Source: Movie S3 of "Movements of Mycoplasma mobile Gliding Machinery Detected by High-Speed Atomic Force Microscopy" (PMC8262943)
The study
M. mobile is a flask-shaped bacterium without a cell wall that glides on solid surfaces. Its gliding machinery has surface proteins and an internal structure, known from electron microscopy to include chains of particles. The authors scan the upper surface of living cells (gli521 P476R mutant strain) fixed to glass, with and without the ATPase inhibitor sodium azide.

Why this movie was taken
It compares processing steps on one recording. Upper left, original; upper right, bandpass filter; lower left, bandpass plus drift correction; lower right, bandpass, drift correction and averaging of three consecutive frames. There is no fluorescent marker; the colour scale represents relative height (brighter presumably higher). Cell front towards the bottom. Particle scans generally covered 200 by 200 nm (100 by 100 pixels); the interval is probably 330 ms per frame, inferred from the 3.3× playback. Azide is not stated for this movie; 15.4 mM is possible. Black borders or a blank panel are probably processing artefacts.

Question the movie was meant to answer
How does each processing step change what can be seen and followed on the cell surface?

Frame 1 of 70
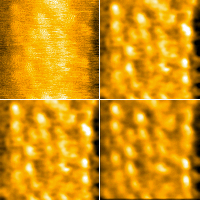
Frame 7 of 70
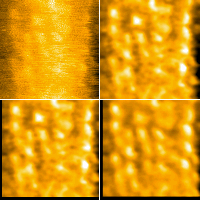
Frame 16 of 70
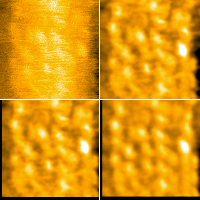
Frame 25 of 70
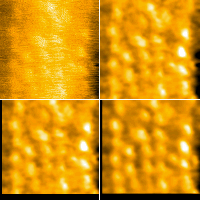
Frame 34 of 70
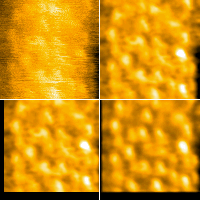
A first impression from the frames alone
One particle revisits two lateral positions (A, B, A, B), perhaps taller in one of them. The notes treat the early rear-central particle and the frame 42 and 67 shifts partly as separate events. Across the whole movie they look like one site with two positions about 10 nm apart across the chain. It is tall at position A in frames 1-7 and then flattens. A lower peak stands at B, nearer the steep flank, from about frame 20 to 41. A tall peak returns to A at frames 42-66 and to B at 67-70. Both positions recur within a few nanometres after drift correction (seen; distances estimated from panels assuming a 200 nm scan). Long dwells of about 2-8 s separated by switches within one scan (about 0.3 s) suggest a bistable unit (inference). A was tall and the long B stay low, hinting that sideways position and height are coupled, but frames 67-68 were tall at B, which weakens this. Twin-motor units are described for this machinery in other work, so one unit tilting or two peaks alternating are both plausible.

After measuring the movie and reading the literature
Motor particle hops sideways and returns, already reported
One particle of the bacterium's internal gliding motor jumps about 12 nanometres sideways, comes back, and jumps again, which is the back-and-forth movement that the source paper itself describes and, by its profile shapes, plots for this particle.

Mycoplasma mobile glides with an internal motor built of chains of ATPase particles, which the probe feels through the membrane. The first reader saw one rear particle occupy two sideways positions in turn. What would decide its cause, a fixed or ATP-depleted cell and faster scans of one site, is not available, so the cause is untested here.

The observation holds for 1 particle, with 3 switches in 70 scans. After registration on other particles it stands tall at A in frames 1-9, nearly flattens, re-forms at B by frames 35-41, is tall at A again in frames 42-66 and at B in frames 67-70. At all three switches the site moved 4.5-6.5 px while features beside it in the same rows moved 1 px or less, and the unfiltered panel agrees. Both places carried signal in 1 of 70 scans, frame 67, the switch itself.

The two-state reading is partly supported. Absolute position does not favour two clusters. Position relative to the next particle does, with means 12 nm apart, though I chose that test after the first failed. Late B is lower than A, but frame 67 is nearly as tall. The weak phase gained height until frame 41; two of seven control sites also rose, and its apparent outward shift disappears relative to the neighbour.

S5 is the same recording averaged. There, a blind search found this site as the only hop-and-return, but it missed the return in single scans and in my own averaging. Among three independent movies all had hops and one, S6, had returns, among weak peaks. Rates did not fall steadily with azide; only 765 mM was clearly low.

The source paper reports the movement: active particles go about 9 nm sideways and 2 nm inward within one 330 ms frame and return. Fig 4A marks this particle. Two panels of Fig 4C show an advance of 35 to 50 nm and a return of 50 to 37 nm, with the shapes of my profiles of this site; this match is by eye. A later paper cites the same movement (PMC8406192). The supplements do not show this event.

What remains is small: a second advance at frame 67 and seconds-long dwells at one site. Two objects alternately pressed against the membrane are still possible at this scan rate. The finding rediscovers a published, plotted result, so I score it low.

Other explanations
1. Two objects, or two parts of a twin motor, alternately pushed against the membrane (about 12%). For: B strengthens in place during frames 10-41 without moving relative to the next particle (rho -0.05); both sites exceed 40 in frame 67. Against: the two peaks of an average particle lie along the chain, 10 nm apart (Fig 2H), while A and B lie across it; 69 of 70 scans have at most one. Not excluded at 330 ms per scan.
2. Drift, line distortion or filter artefact (under 2%): flanking features in the same rows stay, raw panel agrees, 3 of 3 switches.
3. Peak-finding noise (under 1%): sd about 1 px against 4.5-6.5 px switches, held for 4-25 scans.
4. Tip force moving a loosely held particle: no force series available, untested; could contribute.

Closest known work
PMC8262943 (source, opened): nearest; same recording, same movement, size and height drop, and by profile shape the same particle. Left over: a second advance and seconds-long dwells. PMC8406192 (opened at passages): dimeric F1-like ATPase particles; cites the 9 nm sideways and 2 nm inward movement; no tracking of a site in a cell in those passages. PMC11864180 (opened, search for 9 nm, AFM, displacement, lateral: no match): cryo-EM of the dimer. PMC6935860 (abstract only): chain changes with ATP analogues.

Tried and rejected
Outward movement of the low state: absolute x against frame rho 0.55 (n=18), relative to the neighbour -0.05, so rejected as shared motion.
Slow height gain as a property of this site: not established, 2 of 7 controls also rose.
Bimodality in absolute x: not found.
In single-scan S3 tracking the automatic search called this site's 41->42 hop but not its return sequence, because the weak phase broke the track; the one return it called in S3 was elsewhere, about 5 px. Averaging five S3 scans myself also missed this site's return (1 return, elsewhere). So the blind result depends on processing.
Fig 4B as this site: its box lies near row 82, so probably another particle.
Three-frame averaging: the averaged panel fits five scans (0.888) slightly better than three (0.878).
Free two-Gaussian fits per scan: often preferred in A scans, probably elongated peak and sloping background; the fixed-site fit was used instead.

